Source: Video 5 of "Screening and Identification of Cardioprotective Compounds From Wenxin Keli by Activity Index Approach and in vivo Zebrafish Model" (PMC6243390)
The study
The authors test Wenxin Keli (WXKL), a Chinese herbal medicine prescribed for arrhythmia, and fractions of it on zebrafish larvae whose heartbeat is challenged with terfenadine, a hERG channel blocker. They compare untreated, terfenadine-only and co-treated larvae.

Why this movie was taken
It is the side view of the heart of one larva from the WXKL group; companion movies show the normal and terfenadine groups, and vertical views. By the methods, this group should have received 6 µM terfenadine together with WXKL from 48 h post-fertilization, with filming at 72 h; the caption does not restate this, and the WXKL dose is not given for this movie. The larva is cmlc2-GFP transgenic: green is GFP made only in heart muscle. Single-panel widefield fluorescence. The methods give camera rates of 10 or 20 frames per second; which was used here, the playback speed and the scale are not stated, and no clock or scale bar is visible in the frames supplied.

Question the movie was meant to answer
How does the heart beat in a larva of this group, in rate and in regularity?

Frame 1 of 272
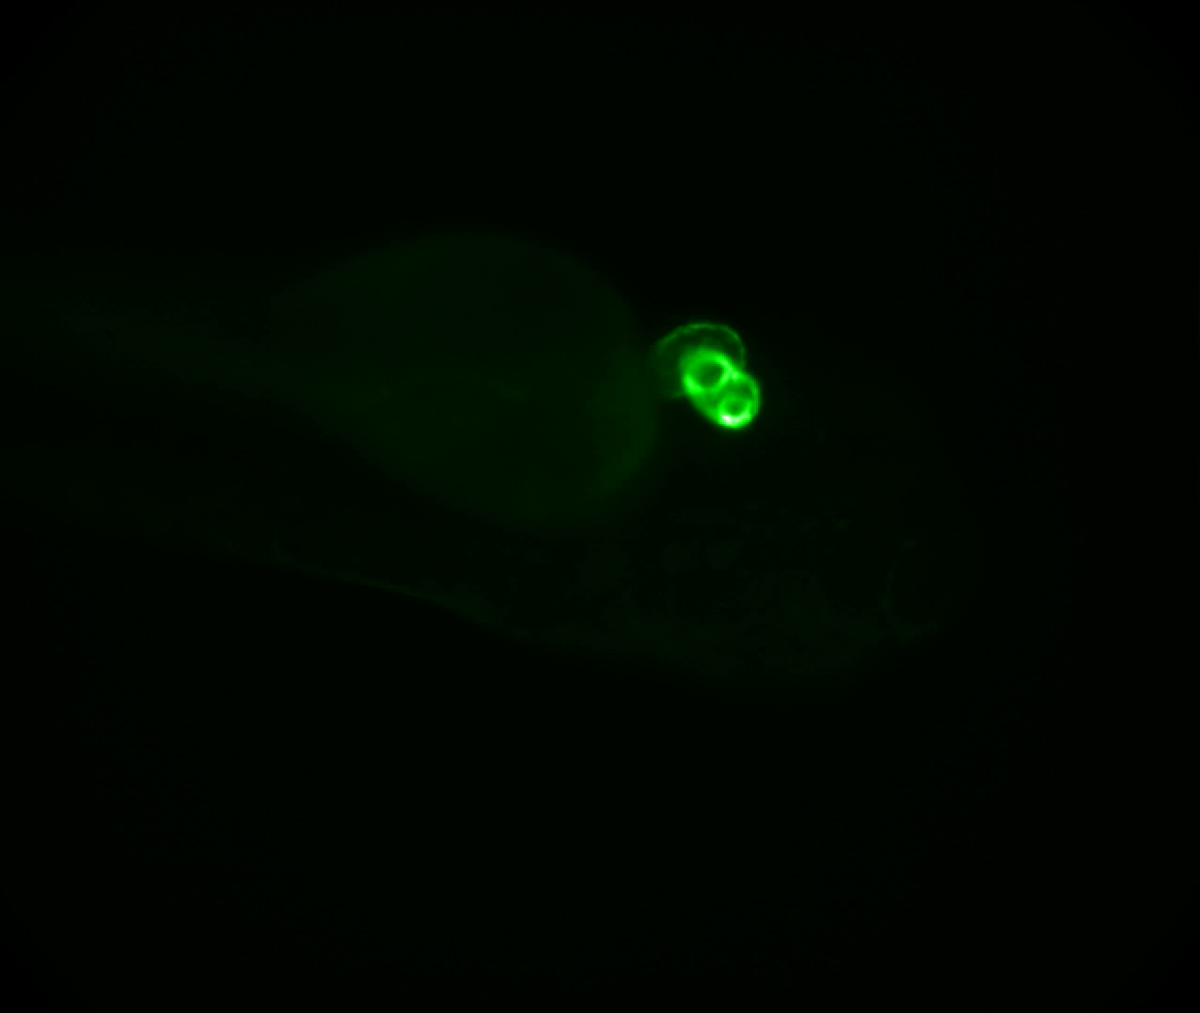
The heart of this larva, about 3 days old by the methods, is a two-chambered pump just in front of the yolk, and cmlc2-GFP marks only its muscle; blood, valves and endocardium are unlabelled. The thin, faint arc on the yolk side is most likely the atrium, whose wall is a delicate muscle layer, and the brighter, thicker-walled, compact body toward the head is most likely the ventricle.

In zebrafish generally, pacemaker cells at the venous inflow start each beat; excitation crosses the atrium, slows at the atrioventricular canal, then triggers the ventricle. hERG-type potassium channels repolarize the muscle. Terfenadine blocks them, prolonging the action potential, and in other zebrafish work this slows the heart and can make the ventricle miss every second atrial beat (PMC7844309). The experiment asks whether a heart co-treated with WXKL keeps a fast, regular rhythm.

Here the atrial wall bows widely, so the atrium is probably filled. The ventricle looks fairly compact around small dark spaces, as it would late in contraction or while resting before its next filling; one view cannot separate these. The two ring-like profiles may be its lumen and a passage such as the outflow tract, seen in projection. One frame cannot establish phase, rate or regularity.

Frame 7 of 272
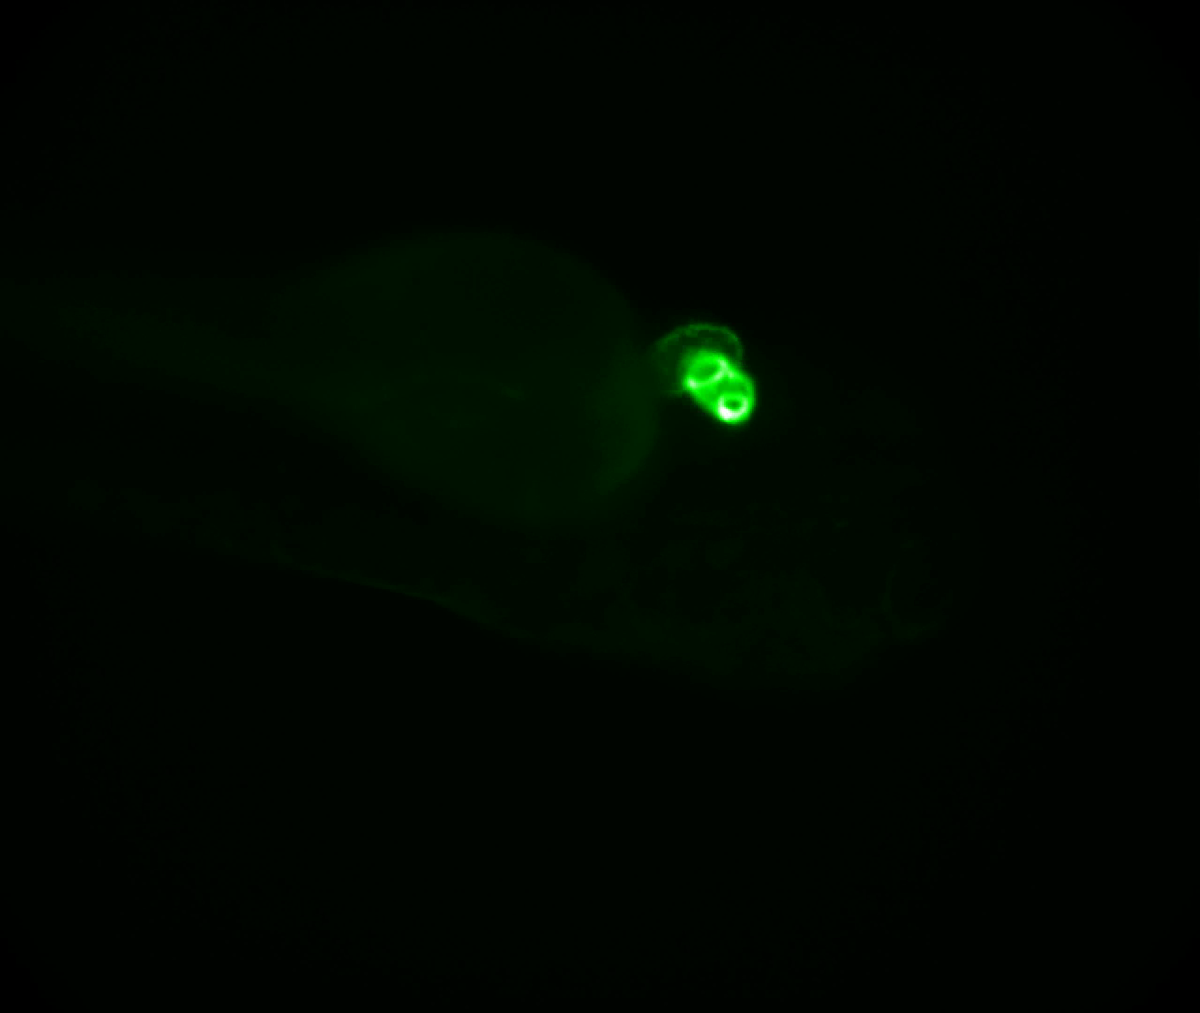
The two chambers are pumping in alternation: the atrium empties as the ventricle fills, then the ventricle contracts while the atrium refills. From the first view to the next the thin atrial wall drew in sharply and the ventricle swelled around a broad lumen. By the current frame the ventricular wall has closed down, its cmlc2-GFP is more concentrated because the same muscle occupies less area, and the atrium bows wide again. This opposite movement supports the earlier chamber assignment and fits excitation passing from atrium to ventricle.

The ventricle is now tighter than at the start, and the first view came just before filling, so it showed a ventricle late in relaxation, waiting for the atrial stroke, rather than one at peak contraction. The upper ring opened into the lumen during filling, whereas the ring nearest the head persisted, as an outflow passage seen end-on might.

This is one beat, with the ventricle answering the atrium and no extra contraction between. The camera caught it in only a few separate images, each held for two or three video frames, and a single beat establishes neither rate nor rhythm.

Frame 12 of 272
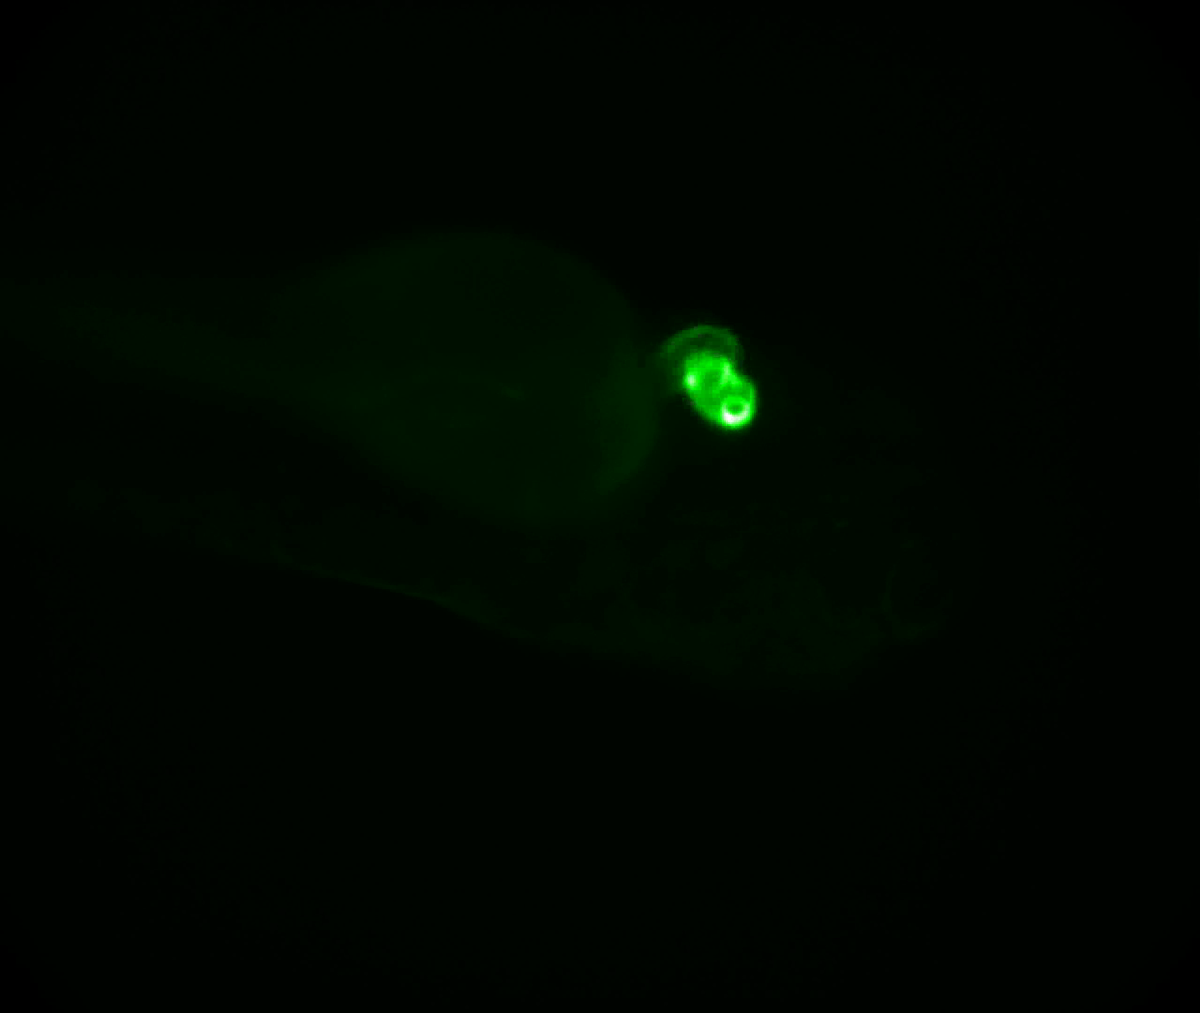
The atrium contracts again just as the ventricle finishes its contraction. The atrium stays wide at frame 9 while the ventricle tightens a little further, its muscle band still closing off the upper ring. By the current frame the atrial arc has drawn in from both ends toward the ventricle and become about a quarter brighter in cmlc2-GFP, as expected when the same thin muscle shortens into a smaller area. It draws in less than in the first stroke, perhaps because it is pushing against a ventricle that is still stiff.

The ventricle lengthens only slightly: the muscle band fades and the two dark spaces begin to merge, either because the muscle is starting to relax or because a little atrial blood is entering. There is no broad lumen as in the previous filling. The ring reopens as it did then, so it is more likely a fold of contracted ventricular wall than a fixed passage. The ring nearest the head again persists.

This is probably a second atrial beat, arriving about ten frames after the first, while the ventricle is barely out of its contraction. Relaxing ventricular muscle pulling on a passive atrium could look similar. Whether the ventricle answers is not yet shown.

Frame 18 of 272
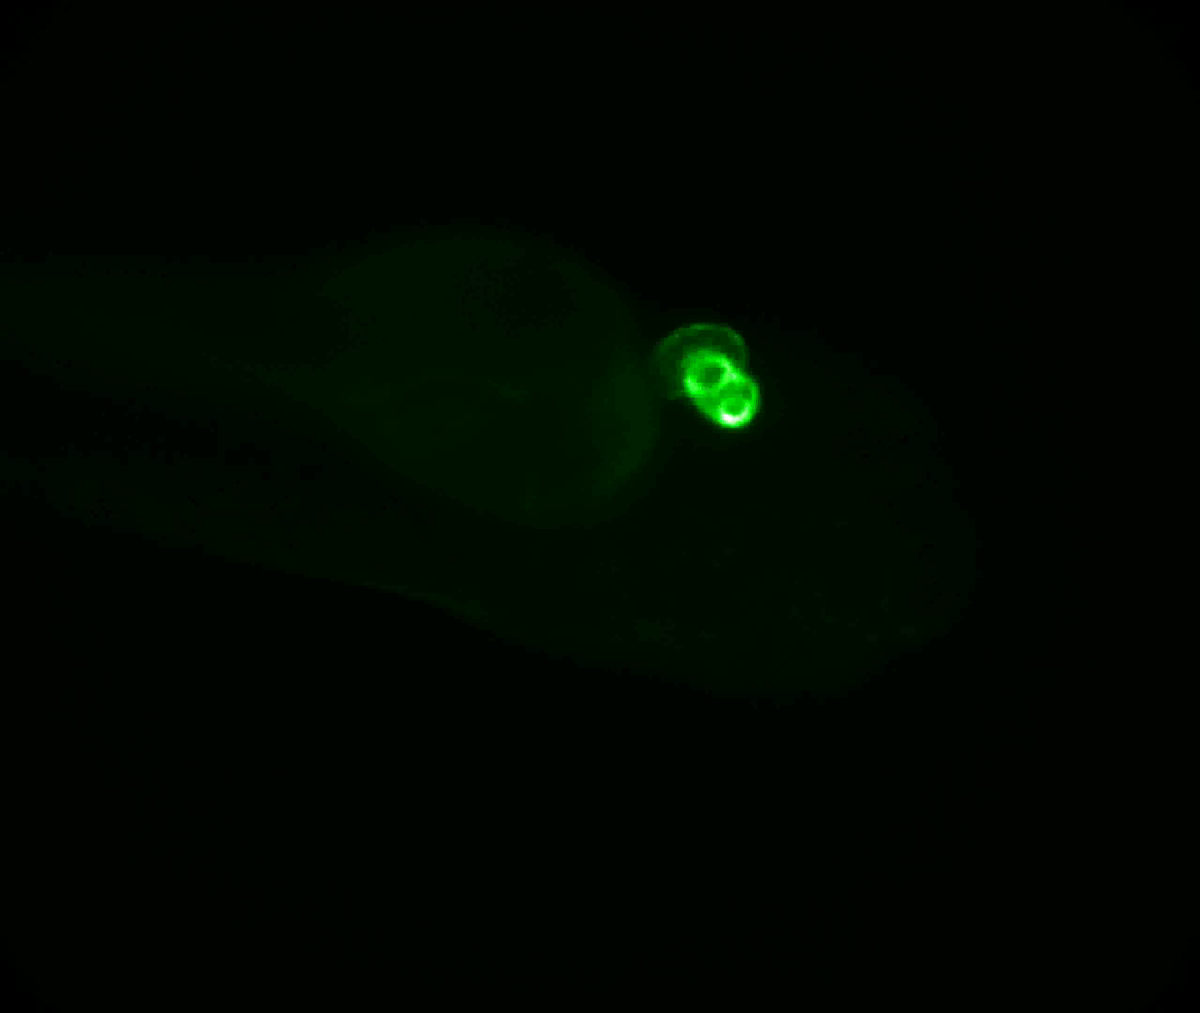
The atrium relaxes and refills, and the ventricle has not answered its contraction. The atrial wall spreads into a wide, thin arc by frame 15 and widely by frame 18, its cmlc2-GFP fading back to the resting level as the muscle lengthens and venous blood presumably re-enters. The apparent hold at frames 13–14 is the frame-12 image repeated, so it is not a pause of the heart.

As the atrium widens, the ventricular muscle band re-forms and encloses the upper space again, and the ventricle shortens by a few percent at frame 15. It never returns to the tightness of frame 9, and by 18 it is slightly longer again with its rings opening. Passive recoil after the atrial push is the likelier reading; a contraction would have closed the lumen. The head-end ring also softens, so it may be moving muscle wall rather than a fixed outflow passage.

Every camera image of this interval is accounted for, so a ventricular peak was not simply missed between views, though one much shorter than the camera interval could be. The atrial stroke at frame 12 was therefore probably not conducted. In other zebrafish work hERG block does this by prolonging ventricular repolarization, so that the next atrial impulse arrives too early (PMC7844309).

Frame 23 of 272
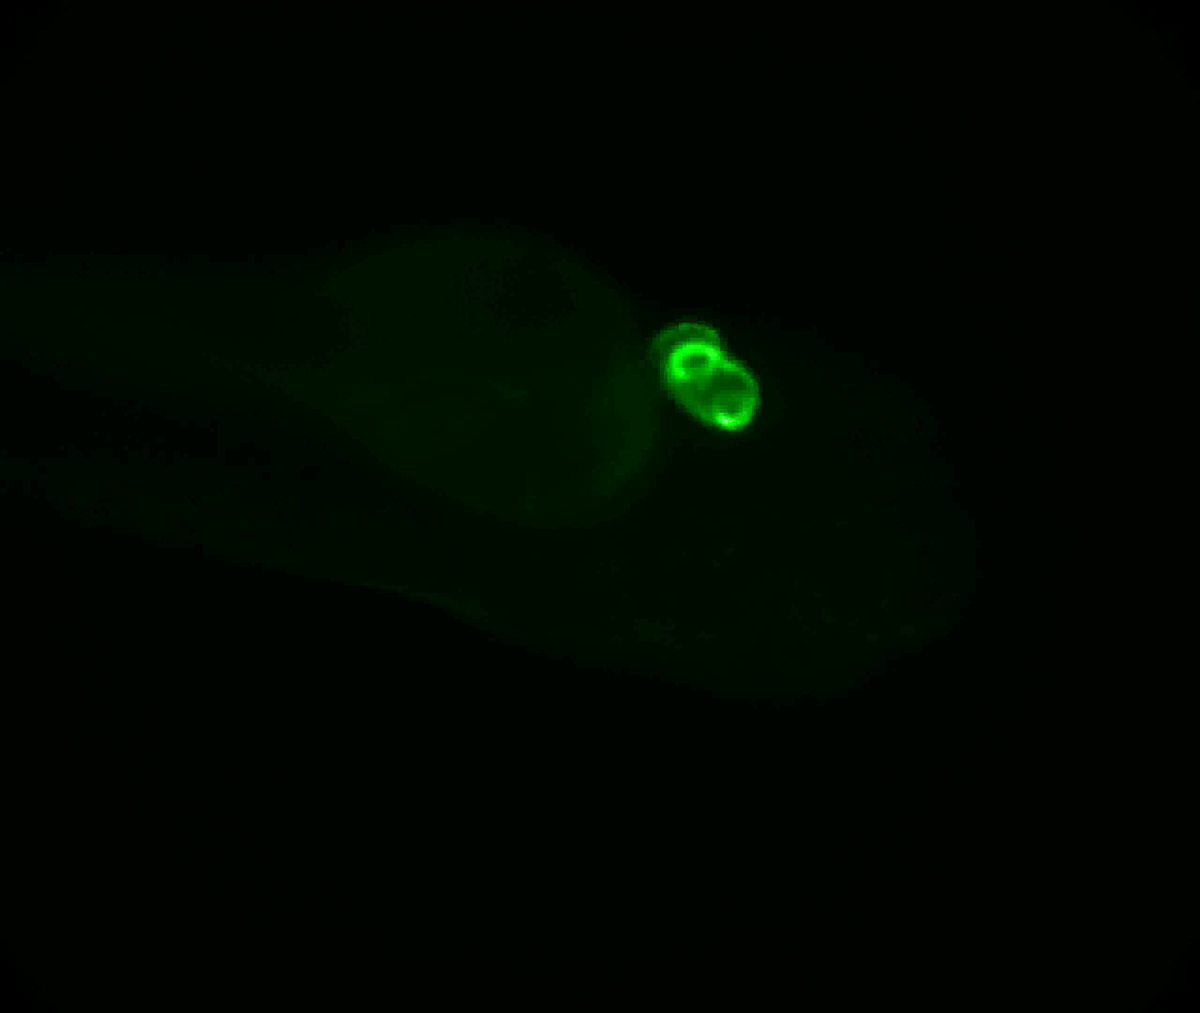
The heart has gone from ventricular relaxation to another atrial contraction, and this one refills the ventricle fully. At frame 20 the atrium is still wide while the ventricular cmlc2-GFP softens and its outline lengthens, so the preceding view was a ventricle relaxing and not a partial contraction. By 23 the atrial arc has narrowed, drawn in and brightened far more than at frame 12, while the ventricle lengthens around a broad lumen, by about a third since frame 18, presumably as atrial blood enters.

The muscle ring beside the atrium stays closed, shifts toward the atrium and becomes sharper, as a collar at the atrioventricular canal or ventricular base might when the filling ventricle pushes it back. This weakens my earlier reading of that ring as a fold that opens during filling. The ring nearest the head instead partly merges with the lumen, so it looks more like ventricular wall than a fixed outflow passage.

The atrium has now drawn in near frames 2, 12 and 23, an even spacing of 10–11 frames. The ventricle contracted after the first but not after the second, as in two-to-one conduction. Whether it answers this stroke is not yet shown.

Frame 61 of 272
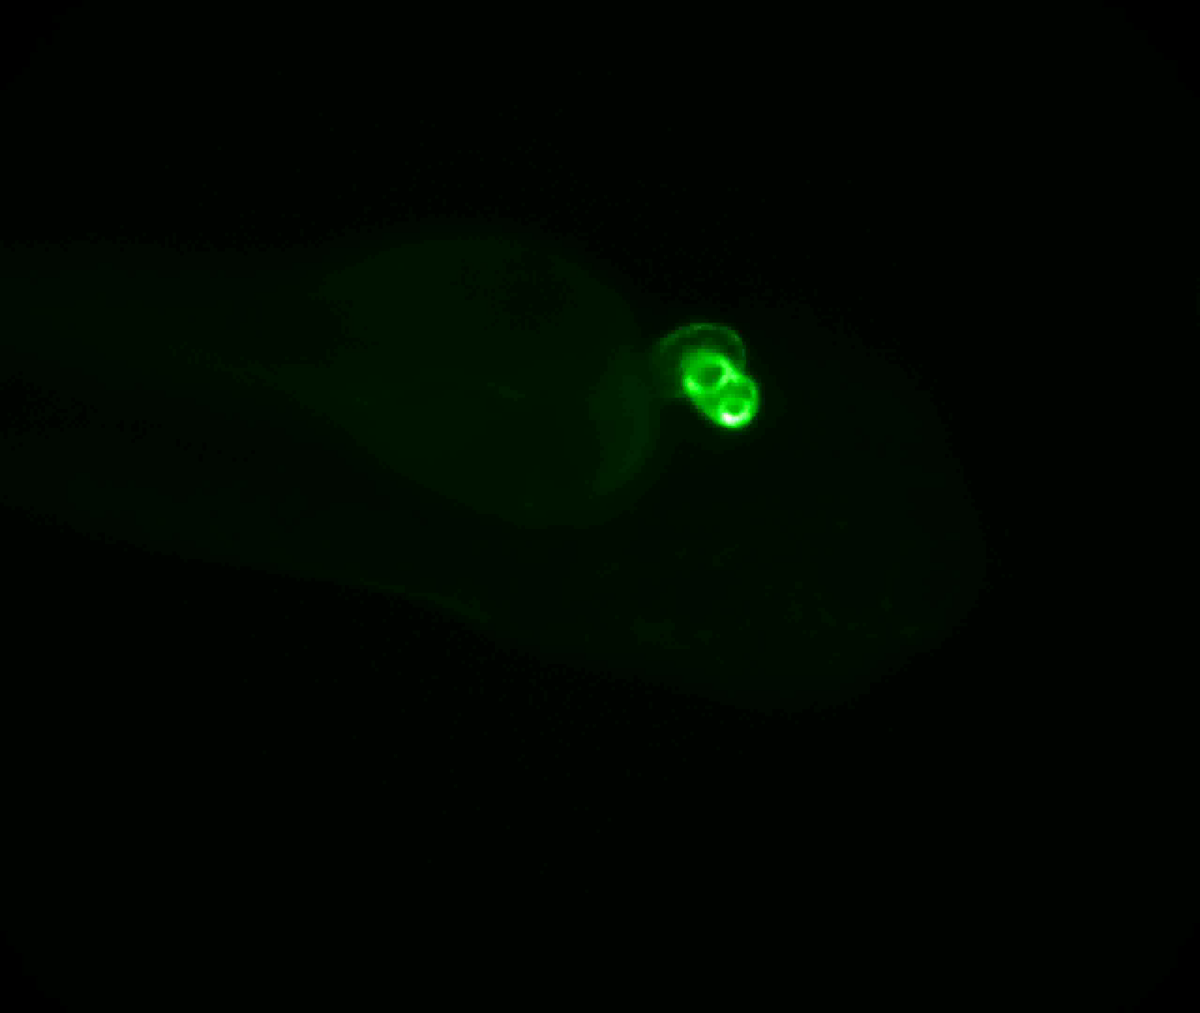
The ventricle answers every second atrial contraction. It shortens after the stroke at 23 and is tightest near 29–31. The atrium then draws in weakly at 34, while the ventricle is just loosening, and no second ventricular contraction follows. From 40 to 45 the ventricle lengthens around its lumen and the atrial arc draws in strongly; the ventricle then shortens, its cmlc2-GFP most concentrated near 51, as the atrium widens. The atrium narrows slightly again around 53–56, also without an answer. At frame 61 the atrium is wide and the ventricle relaxed, much as at frame 18, with no sign of chamber enlargement or weaker contraction.

The ventricle spends about eight frames between being full and being tightest, then loosens a little by 53–56 and rests before its next filling. Residual hERG block could prolong contraction this way, but a normal cycle at this rate could look similar.

Large strokes near 2, 23 and 43–45 are about 21 frames apart, with smaller ones near 12, 34 and 53–56 between them. The atrium thus keeps one beat per 10–11 frames and the ventricle one per 21, so the rhythm is even. The ring beside the atrium widens, then tightens, so it is moving muscle, probably at the ventricular base.

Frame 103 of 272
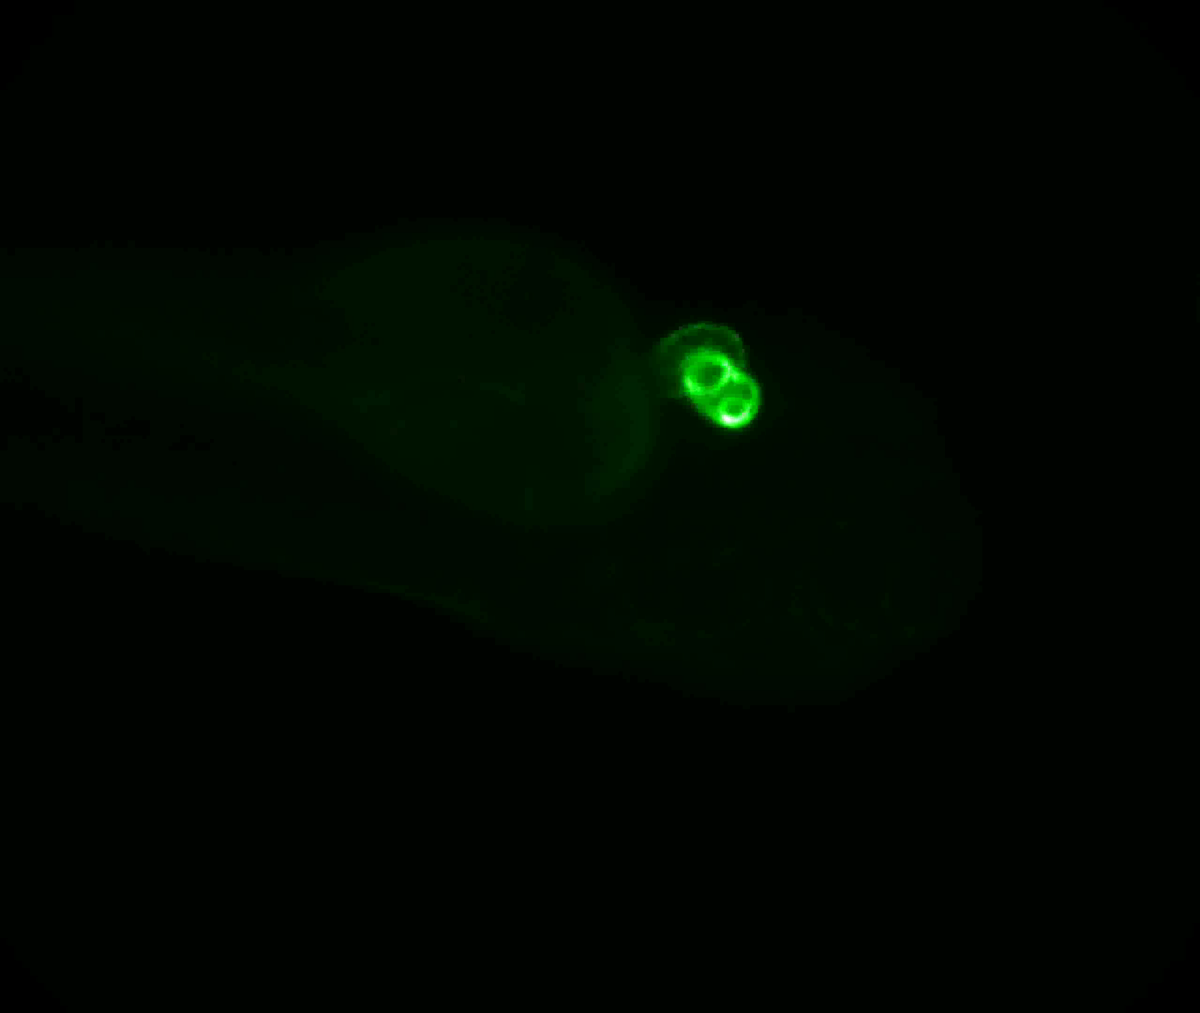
The heart still pumps in the same order and with similar apparent chamber sizes, completing two ventricular cycles. The atrium empties abruptly into a lengthening ventricle at 64 and again at 86. Each time the ventricle shortens within one camera image and keeps tightening for another one or two, to about 70–73 and 92–95, when the ring beside the atrium nearly closes. It reopens by 100, and at 103 the atrium is wide and the ventricle rests as at 61. That supports contractile muscle near the ventricular base.

The atrium also draws in at 75 and 97, with its wall brightening by about a fifth to a third, just as the ventricle begins to loosen. It is wide again one image later, and the ventricle does not re-tighten. These fall half a cycle after the main strokes, like those at 12, 34 and 53–56, which makes two-to-one block the likely reading.

Five fillings since frame 2 give about 21 frames per ventricular cycle. Each camera image is held for two or three frames, so a cycle spans about 7.7 images: near 78 beats per minute at 10 images per second, or 156 at 20. The faster option would need an atrium near 310, far above the 171 ± 6 reported for normal larvae at this age (PMC13262856). So about 78 is likelier, slow for a ventricle but driven by an atrium of nearly normal rate.

